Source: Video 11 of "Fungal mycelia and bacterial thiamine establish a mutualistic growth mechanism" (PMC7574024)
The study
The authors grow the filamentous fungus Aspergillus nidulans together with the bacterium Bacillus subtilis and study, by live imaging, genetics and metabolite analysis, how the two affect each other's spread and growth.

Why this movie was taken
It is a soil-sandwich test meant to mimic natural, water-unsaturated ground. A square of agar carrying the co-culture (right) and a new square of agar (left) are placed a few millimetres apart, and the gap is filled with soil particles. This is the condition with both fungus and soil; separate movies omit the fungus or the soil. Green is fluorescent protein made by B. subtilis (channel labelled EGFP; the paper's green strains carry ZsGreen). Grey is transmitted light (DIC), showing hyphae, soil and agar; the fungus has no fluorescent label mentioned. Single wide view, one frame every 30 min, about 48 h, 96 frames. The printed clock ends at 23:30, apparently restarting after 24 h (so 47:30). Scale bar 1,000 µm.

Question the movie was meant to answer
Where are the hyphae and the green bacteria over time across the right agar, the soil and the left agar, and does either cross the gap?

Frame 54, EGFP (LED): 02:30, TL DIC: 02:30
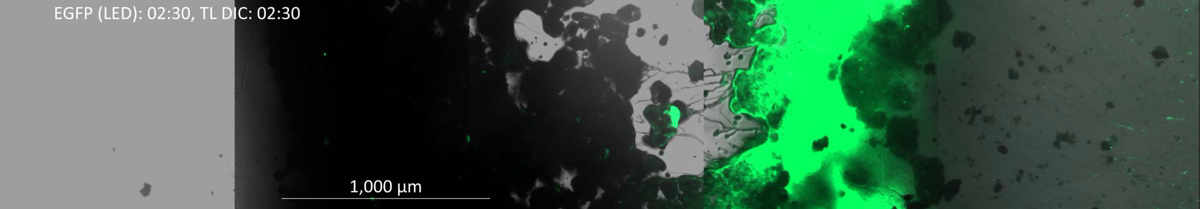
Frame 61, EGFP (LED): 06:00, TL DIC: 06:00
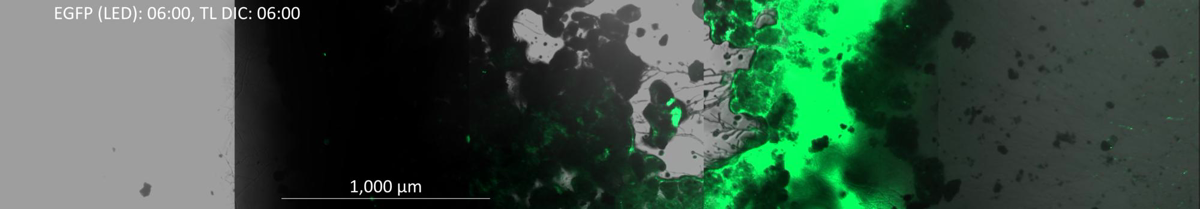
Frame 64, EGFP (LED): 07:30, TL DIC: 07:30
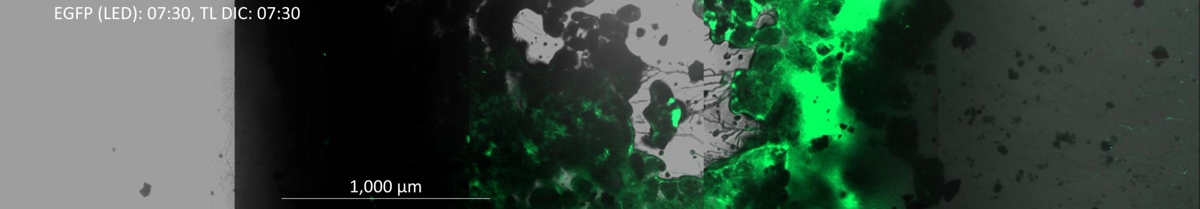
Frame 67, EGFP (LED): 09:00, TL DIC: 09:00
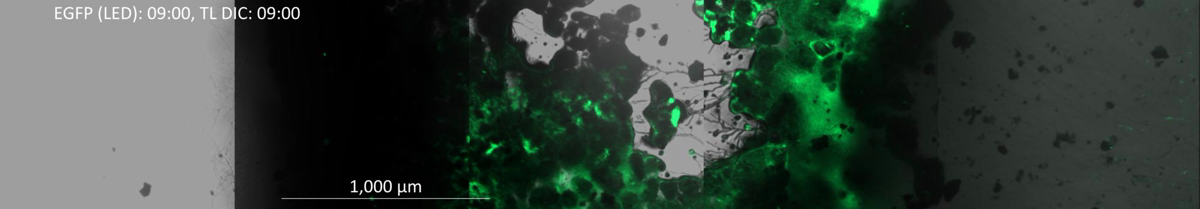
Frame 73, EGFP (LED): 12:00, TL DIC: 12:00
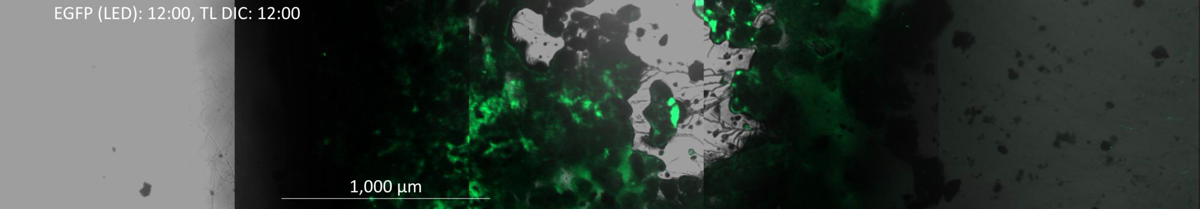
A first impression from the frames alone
Outward-travelling boom and bust of B. subtilis fluorescence. The near-soil population saturates the display, then falls to almost nothing by about 40 h. Patches past the pore brighten and dim later, and the outermost pockets against the new agar are still brightening when the rest fade. The colonised zone thus behaves like a moving pulse, not a filling front. ZsGreen is generally a stable protein, so loss over hours suggests lysis, departure, sporulation with mother-cell lysis, or a local chemical change, more than simple growth arrest. Fungal competition or antagonism, nutrient exhaustion and oxygen loss are all possible. Bleaching alone fits poorly, because pockets of different age behave oppositely under the same illumination schedule.

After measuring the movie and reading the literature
Bacterial glow in soil flares, then fades
In one movie, as green bacteria follow a fungus through a soil-filled gap, the soil nearest the start lights up and then loses about 98% of its glow over roughly 15 hours, the middle soil dims partly and later, and the far edge is still brightening when filming stops; whether the bacteria died, formed spores, left or were simply hidden was not tested.

Untested first: the cause. No viability, spore, pH, second-colour or raw data exist here, and there is one movie of this condition, so what follows establishes a change in visible fluorescence, not in live cells.

When green Bacillus subtilis follows Aspergillus nidulans into the soil gap, the soil next to the old agar becomes extremely bright by 26 h, then dark: mean green falls from 233 (clipped) to 4.6, with a half-time of 1.5-2.1 h in the main fall. Beyond the pore, signal peaks at 34-40 h and sinks to about 40-50%. Pockets along the new agar are still at maximum in the last frame. The observation is confirmed. 'Moving pulse' is only partly supported: 99% of 591 near blocks end below half peak, 77% of 345 mid blocks, but 38% of 396 far blocks, and 40% of those keep over 80%. Peak time tracks distance well in the far tile (rho -0.82), weakly elsewhere, and fall time follows arrival time poorly (rho -0.15 to 0.49).

Simple imaging faults are unlikely as the main cause. Drift is negligible by then, and a pore-side pocket in the same tile keeps two thirds of its signal while the pool loses 98%, though that is a single pocket. Against me, 4 of 11 early specks fade by more than half, and fine DIC detail on the right agar declines.

The visible total falls from at least 5,924k to 1,681k before the new agar lights, then rises to 6,459k. I favour ageing of crowded pockets at about 45%; unseen departure and hiding by hyphae or changing water are about 20% each. The authors note that aerial hyphae disturb fluorescence detection, and DIC darkens throughout.

Neither other soil-sandwich movie (0 of 2) repeats it, nor could it be expected to, since bacteria stay near the source; V13 shows partial local declines. V6 and V10 on agar end with 15 of 16 blocks at maximum, though rising haze may hide local loss.

The paper already plots the event: the Fig 5A kymograph shows the closed lens, and over-exposed Fig S8A darkens too. The text I read speaks only of migration. Reporter loss in old B. subtilis colony centres and travelling bacterial waves are known. I found no printed discussion of such a collapse behind a fungal-highway front, in seven searches of open papers. It is a real, single, unexplained example of a familiar type.

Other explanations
1. Departure or drainage leftwards along hyphae or water films: about 20%. For: the near fall overlaps the mid and far rise; the left agar brightens later. Against: visible total falls more than threefold first. Not excluded.
2. Hiding by fungal growth, water loss or changed pore optics: about 20%. For: DIC falls 152 to 30 through the right agar and 14 to 3 over the pool window; hyphal texture in the pore rises 0.158 to 0.278; the Fig 2A legend says aerial hyphae disturb fluorescence detection. Against: the DIC darkening is gradual and mostly precedes the 30-36 h crash; the described epifluorescence microscope is inverted, its use here being inferred. Not excluded.
3. Bleaching: about 5-7% as main cause. For: 4 of 11 early bright specks lose more than half by frame 30 (for example 229 to 61), two more lose 27-38%, and right-agar bacteria fade from frame 1; some specks may be cells that moved. Against: 5 of 11 hold within about 11% or rise, and neighbouring pockets under one exposure diverge.
4. Acidification or quenching: counted within the best guess. pH falls along hyphae of another fungus (PMC9224906, abstract only).
5. Plasmid loss (ZsGreen is on pHY300): under 3%; cannot remove made protein with a 2 h half-time.
6. Fungal killing: about 5-8%. V6 and V10 show no net loss in 16-21 h, and the paper reports good bacterial growth in co-culture, but not in soil.

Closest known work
Nearest is the source itself, PMC7574024 (opened): the same rise and fall is plotted in Fig 5A, not discussed. What is left as new is only the measured description: fraction lost per zone, fall half-time and order.
Nearest elsewhere, PMC7023499 (opened): GFP at the core of B. subtilis colony biofilms peaks near 48 h then falls; it cites faster loss at the centre than the periphery. Differs: no fungus or soil; a net 12% drop over days, not 98% over hours.
PMC4032360 (opened): E. coli cross patchy habitats as travelling waves followed by a front. Differs: chemotactic waves, no fungus.
PMC6061471 (opened): plate counts of Paraburkholderia with hyphae in soil; without hyphae it declines to the detection limit by day 7, faster at low pH, while hyphae aid survival, which goes against killing by fungus there. Differs: days, no imaging.
PMC5467244 (opened): mycelium enables B. subtilis spore germination and growth in dry poor habitat. Differs: growth side only.
PMC2994887 (opened): GFP becomes almost undetectable in late B. subtilis spores, possibly through low pH. Differs: single spores.
PMC13300857 (opened): bacteria crossing a device with Aspergillus flavus; passages read say nothing on loss behind the front.
PMC9224906, PMC9239063: abstracts only; acid and low-oxygen zones at Coprinopsis hyphae.

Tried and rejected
- Drift: negligible in the near and mid soil after frame 40.
- Defocus: not fully excluded. DIC detail rises in the pore (0.158 to 0.278) and stays or rises in far soil, but falls in the right agar (0.095 to 0.059, back to 0.072). Pool texture rises 0.09 to 0.22 while fading, partly from clipping and signal loss.
- Tile-only stepping: excluded in the far tile, not well excluded in mid and near tiles.
- Signal conservation: not testable because of clipping and out-of-focus glow.
- Right-agar and dark-grain rise near 26 h: mostly glare from the saturated pool, as it peaks with it.
- Left-agar glow as proof of arrival: cautious, since V12 without fungus also has a left-side glow of 24 at its end; Fig 5A does show a colony at the left agar in this experiment.
- General bust in fungus-bacteria co-culture: not seen as net loss in V6 or V10.
- Correction to my first draft: the V12 median final/max is 0.90, not 0.79 (0.79 is its lower quartile); I had also written that other specks hold, but 4 of 11 fade by more than half.

